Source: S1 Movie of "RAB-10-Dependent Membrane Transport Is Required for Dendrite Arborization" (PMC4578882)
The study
The authors use the PVD neuron of the nematode C. elegans, a sensory neuron with a single axon and a large, highly branched dendritic arbor along the body, to ask which membrane trafficking proteins take part in building dendrites. One candidate is the small GTPase RAB-10.

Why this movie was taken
It is part of the description of where RAB-10 is found inside PVD dendrites. Full-length RAB-10 is tagged with GFP and expressed in PVD (grey/white: GFP::RAB-10 signal; the only marker shown). The animal is a living mid-L4 hermaphrodite, anaesthetised with levamisole on an agar pad. The text suggests a single-copy GFP::RAB-10 line, but the caption does not say which line was filmed. One panel; single focal plane, spinning disk confocal, 100x objective; one frame every 0.8 s, 120 frames, about 96 s. Clock at top left, apparently min:s. Scale bar 10 µm.

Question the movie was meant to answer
How is GFP::RAB-10 distributed in PVD dendrites, and does that distribution change over time, and if so how?

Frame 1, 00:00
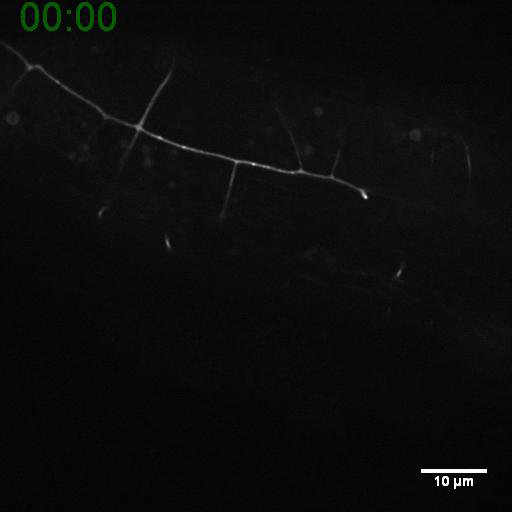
PVD is a touch- and cold-sensing neuron whose primary dendrite runs along the body just beneath the skin, sending out secondary branches that turn into tertiary and then quaternary twigs, the "menorahs". Secondary and tertiary branches are normally in place by the L3 stage, and quaternary twigs complete the arbor in L4 (PMC4669152), so the dendrite has to supply membrane and guidance receptors far from the soma. RAB-10 is a likely organiser of that supply: Rab GTPases switch between a GDP-bound, largely cytosolic form and a GTP-bound form on membranes, and in other C. elegans cells, such as intestine, RAB-10 acts in endocytic recycling. The movie asks whether RAB-10 rides on discrete carriers in dendrites, and whether they move.

At this moment GFP::RAB-10 fills the primary dendrite and its secondaries as a continuous signal, probably cytosolic protein plus vesicles too small to resolve. On top of it sit a few brighter spots along the primary, some between branch points and one just past a secondary, likely RAB-10-rich membrane compartments. The brightest patch lies where the primary dendrite disappears from view, which could be a true ending or a bend out of the single focal plane. The isolated short segments are probably higher-order branches crossing that plane. One frame cannot tell moving carriers from stationary ones.

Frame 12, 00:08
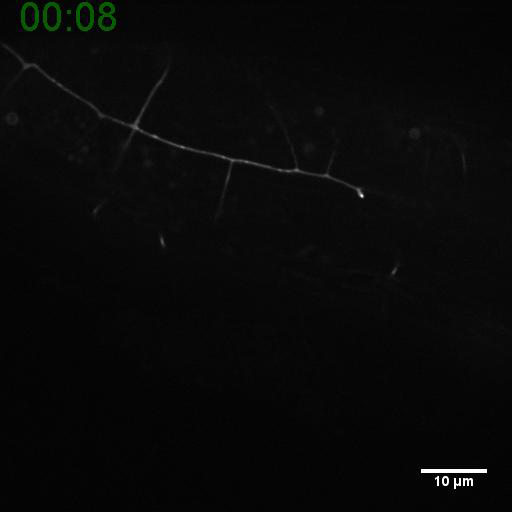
A RAB-10 carrier makes a fast, one-way run in these first seconds, so part of the dendritic pool is clearly mobile. The bright spot just past the mid-dendrite secondary sets off toward the visible end; two spots lie close together at first, so I take it as probably the same one. It passes the next two branch points without stopping and reaches the end patch by about 00:08. It covers about 12 µm in the last 5 to 6 s, roughly 2 µm/s, which suits motor-driven transport on microtubules and is far too directed for diffusion. The soma is out of view, so I can only call this heading forward. A weaker streak then brightens about 2 µm past the same secondary and stays there.

Other compartments hardly move. Of the two spots beyond the crossing secondaries, the nearer stays about 3.5 µm from that junction, like a docked endosome. The farther shifts by about a micrometre, so it is confined rather than fixed. The end patch persists, and the arriving carrier does not visibly brighten it. No branch grows or retracts; the whole arbor moves together by under a micrometre, so the animal shifted slightly. The final dimming affects tissue background too, so it does not indicate RAB-10 loss.

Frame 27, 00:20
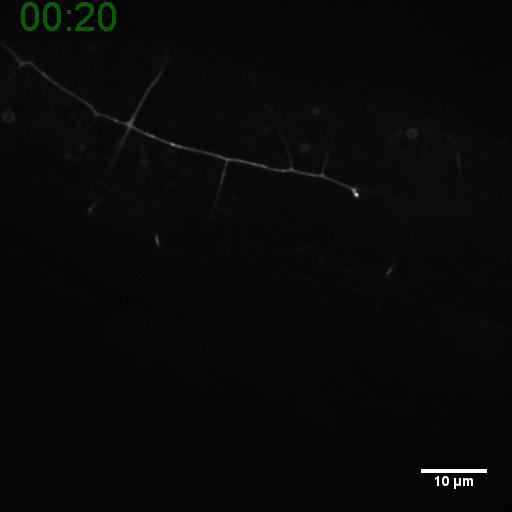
RAB-10 carriers now travel the opposite way, back toward the crossing junction, and reach one of the two compartments there. The spot waiting just past the mid-dendrite branch point starts moving at about 00:09 and passes back through that branch point. It follows a second spot already ahead of it. They cover roughly 8 µm at about 0.9 µm/s and close on the farther compartment by 00:19 to 00:20. This arrival explains why that compartment brightens as a streak and then as a compact spot about half a micrometre nearer the junction. Overlap does not show that their membranes fuse. The slower speed and opposite heading suggest a different motor from the earlier forward run.

Another spot leaves the crossing junction itself in the last couple of seconds and moves about 2 µm the same way, toward the preceding branch point. In the mid-dendrite secondary, a faint spot moves inward from about 5 to 3 µm from its base between 00:09 and 00:12, a hint of RAB-10 traffic out of a side branch. The nearer compartment and the end patch stay in place. The arbor shifts together by just under a micrometre, and faint branches become slightly clearer, probably from refocusing rather than growth.

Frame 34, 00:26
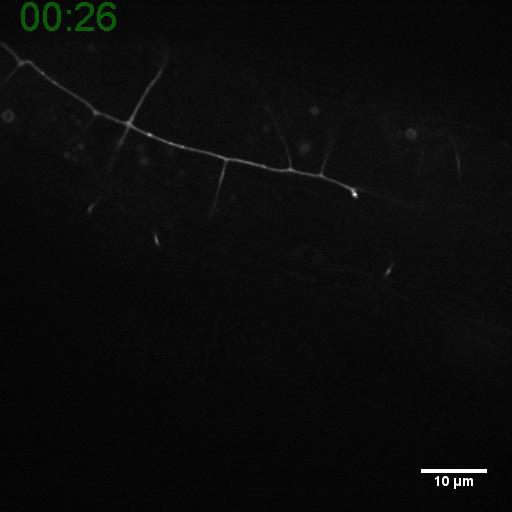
RAB-10 carriers now leave the farther compartment in both directions, so the redistribution between the two sites is real transport. One spot separates from it at about 00:23 and crosses the 3.5 µm gap toward the junction at about 0.9 µm/s, reaching the nearer compartment by 00:25 to 00:26. The nearer compartment then brightens relative to the adjacent shaft by about half, as expected when a carrier overlaps it; docking or fusion cannot be judged. A second spot creeps forward from the same place by about a micrometre in 3 s, and together the two departures stretch the farther compartment into an uneven streak. A residual spot remains there.

The simplest reading is that the carriers which had gathered at this compartment part again, some driven one way and some the other. A resident endosome shedding carriers at both ends would look the same.

The spot that left the crossing junction is not lost: it fades but reaches about the preceding branch point by 00:26. The end patch persists. A very faint process seems to continue beyond it, which favours the dendrite bending out of the focal plane over a true ending. No branch clearly grows or retracts.

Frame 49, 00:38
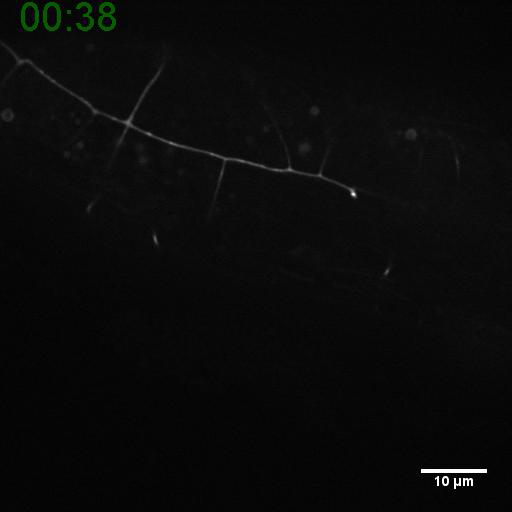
Two RAB-10 carriers run in opposite directions along the primary dendrite. The one that reached the nearer compartment emerges on its far side and continues back through the crossing junction at about 00:31 and the preceding branch point at about 00:36. It covers close to 11 µm in 12 s, about 0.9 µm/s. The one that crept forward from the farther compartment speeds up. It covers about 14 µm in 10 s, roughly 1.3 to 1.4 µm/s, passing the mid-dendrite branch point at about 00:32 and nearing the next. Neither enters a secondary or makes a lasting stop at a branch point.

Such sustained, opposite movements on one stretch suit opposing microtubule motors. In PVD the anterior primary dendrite has predominantly minus-end-out microtubules and the posterior one mostly plus-end-out (PMC4669152), so mixed tracks are a less likely reason, though this movie shows neither tracks nor motors.

Both compartments outlast these departures. The nearer stays about 3.5 µm from the junction and dims somewhat after 00:30. The farther becomes a compact spot again within a micrometre of its old place, as a semi-stable endosome would. The patch at the bend persists, and the secondaries keep their layout.

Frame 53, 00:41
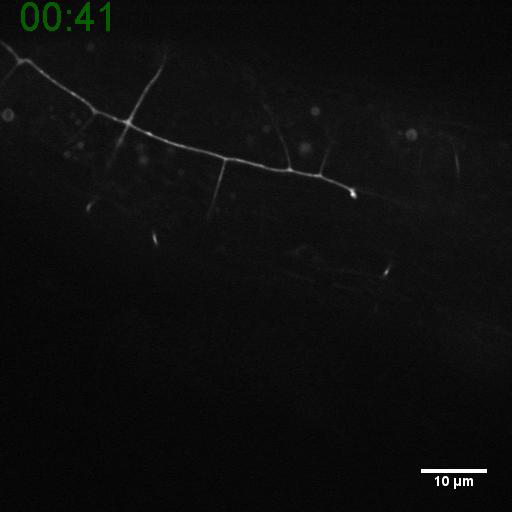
Both RAB-10 carriers keep going, so transport along the primary dendrite continues in the two directions at once. The forward one passes the branch point after the mid-dendrite secondary at about 00:40 without a visible pause and nears the next branch point by 00:41. It covers about 6 µm in 3.2 s, close to 1.9 µm/s. The backward one, now in the stretch before the crossing secondaries, covers about 2.3 µm, near 0.7 µm/s, with a fainter spot following roughly 2 µm behind. The forward carrier therefore moves more than twice as fast here, which could reflect different motors or loads; the movie labels neither.

The nearer compartment holds its position about 3.5 µm from the junction, like an anchored endosome. The farther one weakens into the shaft within about two seconds even as the whole image brightens at the end, so general dimming does not explain it. No spot is seen leaving it, so release of RAB-10 to the cytosol, unresolved carriers or a slight focus change all remain possible.

The patch at the bend persists, and the faint process beyond it is a little clearer, again favouring a continuing dendrite. The brighter secondaries match the background and show neither growth nor delivery.

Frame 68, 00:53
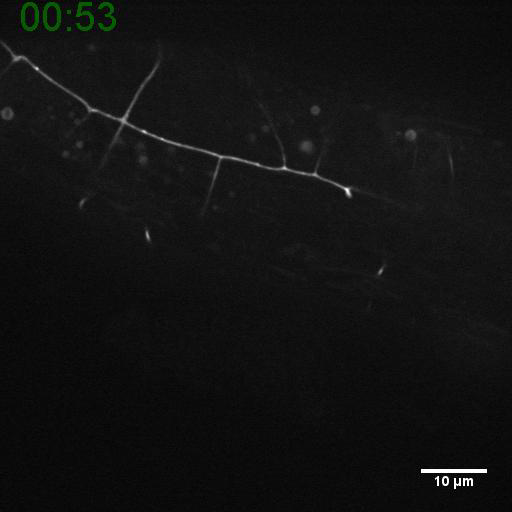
A new RAB-10 carrier enters the visible dendrite and meets the backward traffic head-on. It passes the branch point at the start of the visible primary by 00:44 and runs forward about 12 µm in 9 s, near 1.3 µm/s, to just past the branch point before the crossing secondaries at 00:53. Around 00:46 to 00:48 it overlaps the two spots coming the other way. A bright spot then continues forward and weaker ones continue back at about half a micrometre per second, so the carriers most simply slip past each other. Exchange during the overlap cannot be excluded. Directed runs both ways on the same stretch again suit motor transport, although outward and inward cannot be assigned without the soma.

The spot about 3 µm past the first branch point is a resident compartment; it briefly brightens as the carrier passes and again when the backward spot reaches it. The earlier forward carrier reaches the end patch by 00:44.

Beyond the crossing secondaries, the nearer compartment stays in place while the farther one fades and returns, so mobile and stationary RAB-10 pools coexist. The end patch now looks like a short stub beside the continuing dendrite, possibly a branch base leaving the plane rather than a bend.

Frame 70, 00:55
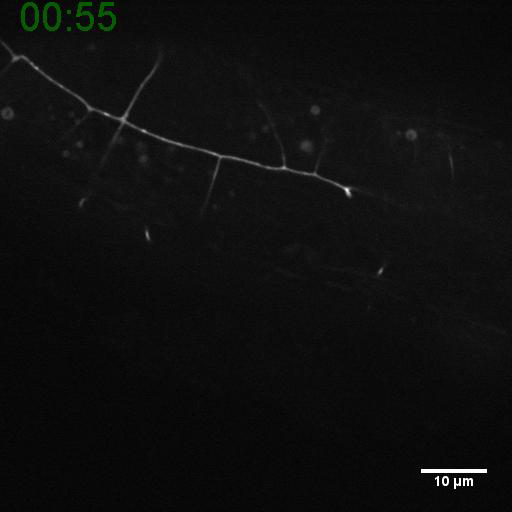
The forward RAB-10 carrier stays on the primary dendrite after the branch point instead of turning into the side branch. It moves on as a compact spot by about 1.8 µm in 1.6 s, a little over 1 µm/s, while the arbor stays still, and ends just under 3 µm short of the crossing junction. It can be followed through these frames one by one, so a single motor-driven carrier is a better reading than a new one setting off from the branch point.

The backward carrier leaves the resident compartment it had overlapped, about 3 µm past the first visible branch point, and moves on toward that branch point by almost a micrometre. This explains why the resident compartment looks weaker. A faint spot farther along the same stretch may be another carrier, but I cannot trace its origin.

The nearer compartment beyond the crossing stays in place, like an anchored endosome. The farther one fades into the shaft again, as does a faint spot in the next stretch, but slight overall dimming contributes.

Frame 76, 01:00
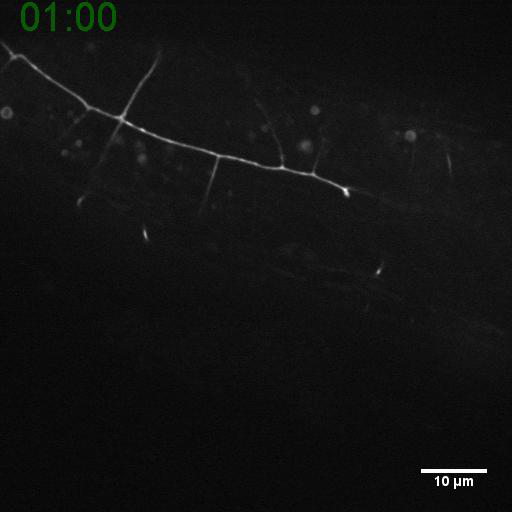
The RAB-10 carrier reaches the crossing junction, passes through it slowly and carries on along the primary dendrite. The junction becomes distinctly brighter at about 00:58 without a comparable rise in the neighbouring shaft, and by 01:00 the extra signal lies as a short streak a little over 1 µm beyond it, on the side of the nearer compartment. Its smallest step, about half a micrometre in 0.8 s, comes just as it leaves the junction, so this is a slow phase rather than a full stop. Microtubule ends or a change of track could slow its motors there, though this is a guess. Earlier carriers crossed branch points without an obvious delay, so a junction is not an obligatory obstacle. No spot is visible in either secondary.

The backward carrier reaches the first visible branch point by about 00:58, completing a passage of more than 25 µm that began near the farther compartment.

The nearer compartment holds its place about 3.5 µm past the junction, still separate from the arriving signal, so no docking or fusion is seen. A faint spot in the next stretch also stays fixed for several seconds, another probable resident site. The branches and the end patch keep their layout.

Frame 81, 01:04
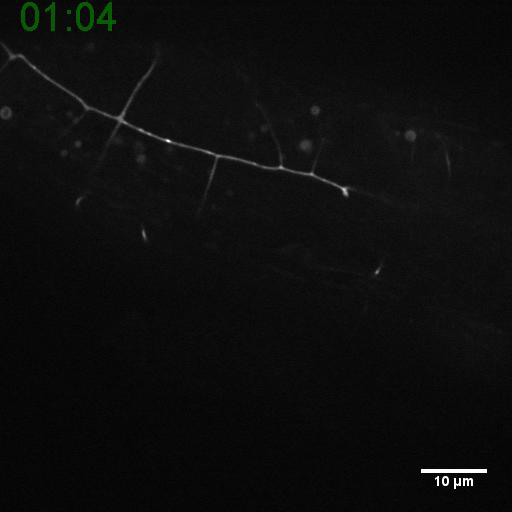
The forward RAB-10 carrier now crosses the gap between the two sites beyond the junction, the reverse of the transfer made by a backward carrier earlier. It reaches the nearer compartment by 01:01, where the two overlap as one bright spot. A compact spot then moves away on the far side, and a weaker spot stays behind at the original position. From 01:01 to 01:04 it covers about 4 µm relative to the junction in near-even steps, about 1.7 µm/s. That steady one-way motion fits motor-driven transport without a resolved pause.

The simplest reading is that the carrier slid past an anchored endosome, as the backward carrier also seemed to. A brief contact, or release of a fresh carrier from that endosome, would look the same. By 01:04 it lies at about the farther compartment's site; docking cannot be judged yet. Carriers converging there also preceded that site's brightening at about 00:20, so passing traffic can account for part of its changes. The secondaries and end patch are unchanged.

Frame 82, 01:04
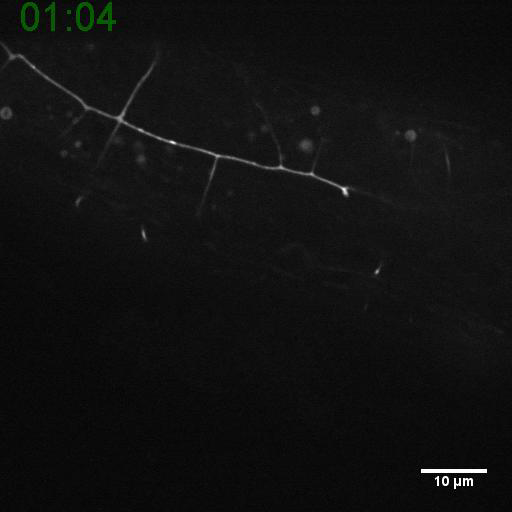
The RAB-10 carrier keeps going the same way and does not settle at the farther resident site. It advances about 0.7 µm in this single 0.8 s step, while the crossing junction and the nearer compartment stay put. It now lies almost 9 µm past the junction, slightly beyond where the farther compartment used to brighten, and no distinct spot is left behind there. That weakens the idea that this arrival refills that site, though a small deposit of RAB-10 would be hard to see against the shaft.

The step works out at about 0.9 µm/s, roughly half the speed of the preceding run. The motors may have slowed, perhaps by changing tracks or meeting the resident membrane, but one step cannot separate this from a short pause.

The nearer compartment and the faint spot beyond the next branch point stay fixed, so movement remains limited to this carrier. The branches show no growth or retraction.

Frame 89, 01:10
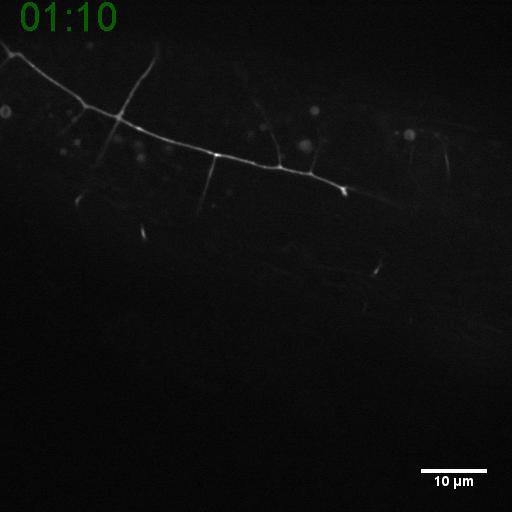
The RAB-10 carrier resumes fast travel along the primary dendrite and then slows sharply at the next branch point. It lies about 7 µm short of that branch at 01:04 and barely advances in the first step. It then covers nearly 6 µm in about 3 s, roughly 1.8 µm/s, before creeping up to the point where the secondary leaves at only about 0.6 µm/s. The earlier slowdown was therefore a brief pause, and motor-driven transport on microtubules remains the best reading.

At 01:10 the branch point stays compact and bright even though the shaft is slightly dimmer, so the RAB-10 signal there comes from the arrival. No spot is visible in the secondary, so the carrier may be pausing or docking; whether it will turn is still open. The crossing junction also slowed it, perhaps where microtubule tracks end or change. But earlier carriers passed this same branch point with no lasting stop, so any such delay varies from carrier to carrier.

A fainter spot leaves the crossing junction at about 01:08 and reaches the nearer compartment's neighbourhood by 01:10, probably another forward carrier. No distinct spot remains at the farther site, which again argues against refilling. The nearer compartment stays anchored, and no branch grows or retracts.

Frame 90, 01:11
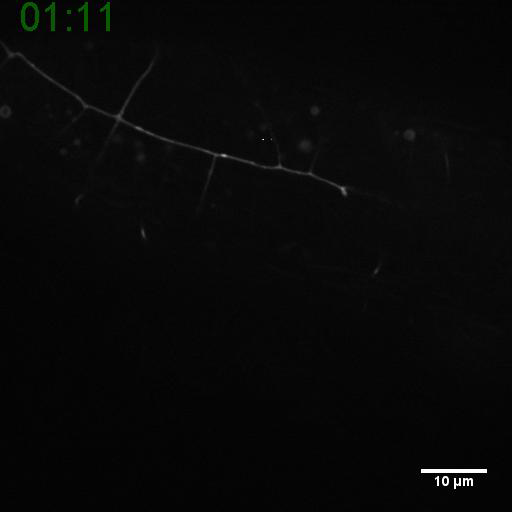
The RAB-10 carrier leaves the branch point where it had slowed and keeps its heading along the primary dendrite instead of turning into the secondary. It lies just over 1 µm past the branch as a short streak along the shaft, while the branch point itself has dropped back to shaft brightness. The whole carrier therefore seems to have moved on, with no visible deposit, which argues against stable docking there. A step of about 1.1 µm in one frame gives roughly 1.4 µm/s, close to its earlier fast phases, so the motors apparently re-engaged quickly.

This is another branch point where the carrier has slowed and then continued on the primary dendrite, consistent with a brief obstacle or track change. Earlier carriers crossed this point without such a delay, so it is not a rule.

The nearer compartment and the faint resident spot about 4 to 5 µm ahead of the carrier have not moved. The general dimming affects the surrounding tissue too, so it does not mean RAB-10 is being lost.

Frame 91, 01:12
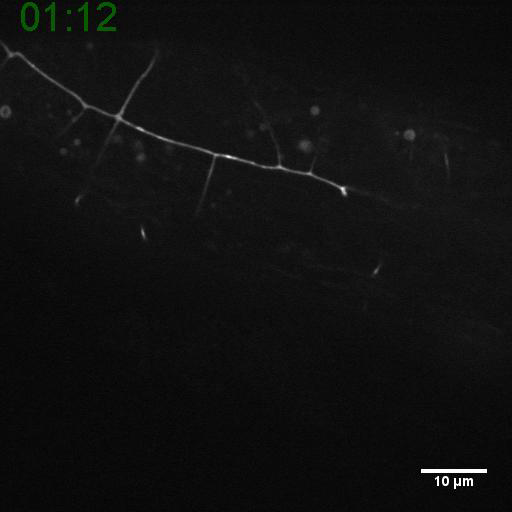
The RAB-10 carrier keeps moving away from the branch point along the primary dendrite, but more slowly. It advances about 0.7 to 0.8 µm in this frame, to roughly 2 µm past the branch, while the branch point and the resident sites stay still. That gives about 0.9 to 1 µm/s, compared with about 1.4 µm/s in the last step and 1.8 µm/s in the fast runs. Motor-driven transport with variable speed still fits, and a brief pause within this step would give the same average.

The carrier remains a short streak along the shaft. This could be a tubular endosome, a form RAB-10 helps organise in other cells, or a small vesicle blurred by its own motion.

No distinct spot stays at the branch, so continued travel without a visible deposit is supported. The faint resident spot is now about 3.5 µm ahead. The clearer secondaries accompany a brighter background, so they show neither growth nor RAB-10 delivery.

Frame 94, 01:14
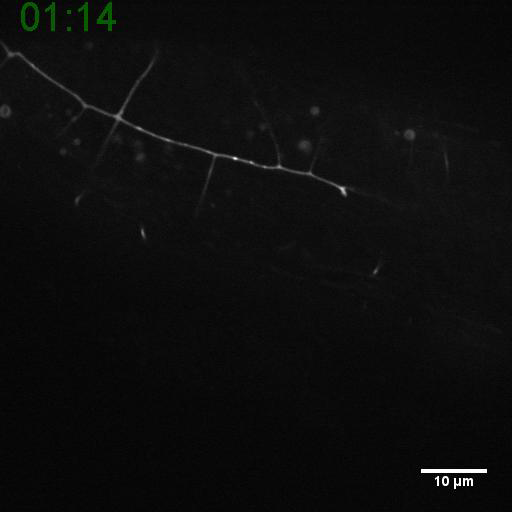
The RAB-10 carrier stops its one-way run between branch points and apparently slips back slightly. It first advances about 1.2 µm in one frame, roughly 1.5 µm/s, then gains little more, and finally lies about 0.5 µm nearer the branch it left, at about 3 µm from it. The arbor stays still. A stall with a brief reversal suits a carrier bound to opposing motors or changing microtubules, though one small backward step could also be tethered jiggling. As it slows, the streak shortens into a compact spot, which favours motion blur over a long tubule, although a retracting tubule would look alike.

The resident spot ahead sharpens but stays in place, still about 2.5 µm away, so contact with it cannot explain the stall. A faint spot is discernible at the farther site, but it shifts forward by more than a micrometre in the last step. It is therefore more likely a small carrier passing through than RAB-10 refilling that site. The nearer compartment remains anchored, and the secondaries keep their layout.

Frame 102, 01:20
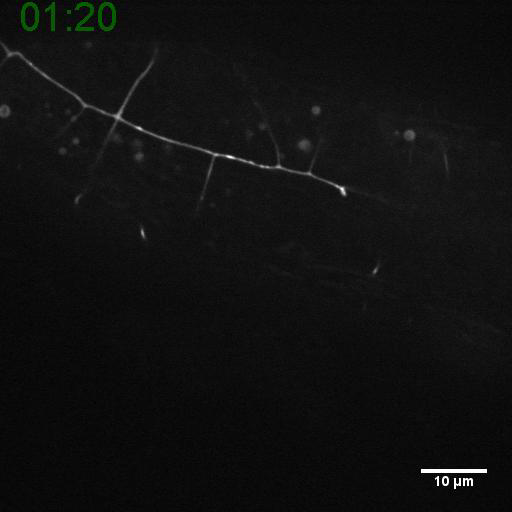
The RAB-10 carrier stays trapped in one short stretch of the primary dendrite, shuffling back and forth instead of resuming its run. It starts about 3 µm past the branch it left, slips back to about 2.4 µm by 01:16, returns to about 3 µm by 01:17 to 01:18, then drops back to just over 2 µm by 01:20, while the branch and nearer compartment stay put. The earlier small reversal was therefore not a one-off. Opposing motors in a tug-of-war, or a loose tether to the cytoskeleton, would both produce this confined movement. At the end the spot is a short streak along the shaft, perhaps stretched by pulling or blurred by motion.

Other carriers keep moving nearby, so the dendrite as a whole is not blocked. The faint forward spot runs on from the farther site toward the branch, about 6 µm in 4 s. Ahead, another spot reaches the next branch point by about 01:17, lingers, and turns back by 01:20. In the mid-dendrite secondary, a faint spot appears about 7.5 µm from its base just before 01:20 and has moved inward slightly by the last frame, so it is coming from farther out rather than entering from the primary. The branch layout is unchanged.

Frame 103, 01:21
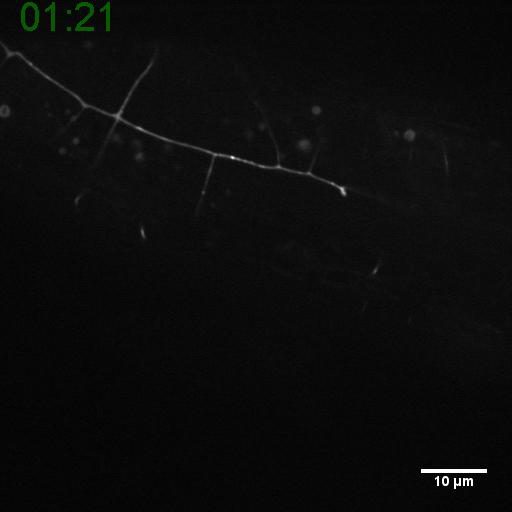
A RAB-10 carrier is moving inside a secondary branch, toward the primary dendrite. In the secondary at the branch point where the long-run carrier had slowed, the spot lies about 7 µm out at 01:20 and about 6 µm out at 01:21, and it stands out more sharply although the whole image has dimmed. About 0.9 µm in one frame, near 1.1 µm/s, suits motor-driven transport and continues the inward shift of the preceding frame, so recent entry from the primary is unlikely. It could be bringing membrane back from higher-order branches.

The carrier in the primary remains confined: its streak becomes a compact spot about 2.6 µm past the branch, some 0.4 µm farther out, within its earlier shuffling range. Near the visible end, a spot that has just entered the primary dendrite steps backward by about 0.7 µm, probably another carrier. The nearer compartment stays anchored. The faint signals between the last branch points change too little in this step to read, and no branch visibly grows or retracts.

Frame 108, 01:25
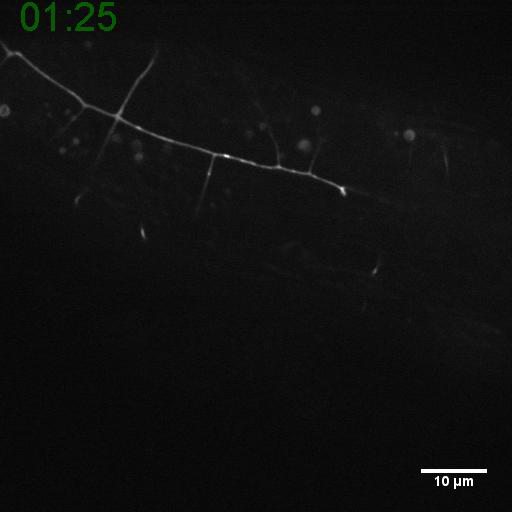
RAB-10 traffic is now busy in both directions and in a side branch. The carrier in the secondary keeps travelling toward the primary dendrite, from about 6 µm to about 3 µm from the branch point in roughly 4 s, in steps of 0.2 to 0.9 µm. This one-way motion at varying speed suits a microtubule motor meeting intermittent resistance. It shows RAB-10 membrane moving inward along a side branch, perhaps as recycled cargo. It has not yet reached the primary dendrite.

In the primary, the shuffling carrier sits almost still about 2.6 µm past the same branch, then slides back to about 1.6 µm as a short streak. That lies beyond its earlier range, so a fixed tether is less likely and a shift toward backward-pulling motors more so. Behind it, the spot that turned at the next branch point also runs backward, by about 3 µm, and another travels back from the visible end by a similar distance. Two fainter spots go forward, each about 4.5 µm in 4 s: one in the stretch before the crossing secondaries, the other setting off from the nearer compartment.

That compartment itself stays anchored. The final brightening is general, and the branch layout is unchanged.

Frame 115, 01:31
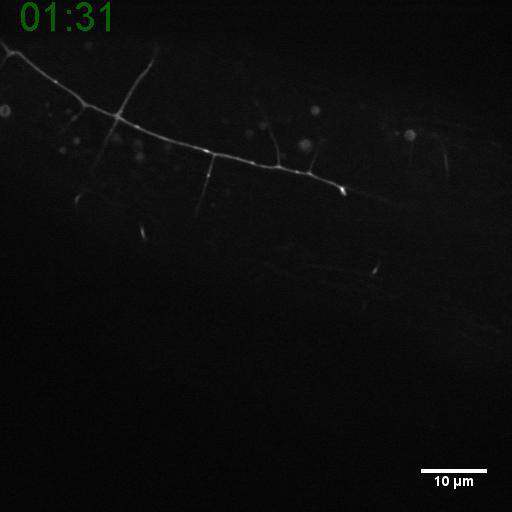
The RAB-10 carrier in the primary dendrite now reverses outright: it travels back to the branch point and through it. It starts about 1.6 µm past the branch, reaches it by 01:28, and by 01:29 sits about 1.5 µm on the other side, toward the crossing junction, where it halts until 01:31. About 3 µm in 4 s, near 0.8 µm/s, is slower than its forward runs. A fixed tether is no longer plausible; a switch to an opposing motor would probably explain the shuffling followed by retreat. The carrier bypasses the secondary a second time. A fainter backward carrier catches up with it there, and a faint spot then continues ahead, most simply an overtaking.

The carrier inside that secondary stalls about 3 µm from the branch and ends perhaps 0.2 µm farther out. Near the last branch point, the backward spot from the visible end meets a forward one; a single spot remains and creeps back, so merging or one fading is possible. A new forward carrier enters past the first visible branch point at about 01:26 and covers about 6 µm by 01:31, roughly 1.2 µm/s.

The nearer compartment and the resident spot about 6 µm past the mid-dendrite branch stay anchored. The branch layout is unchanged.

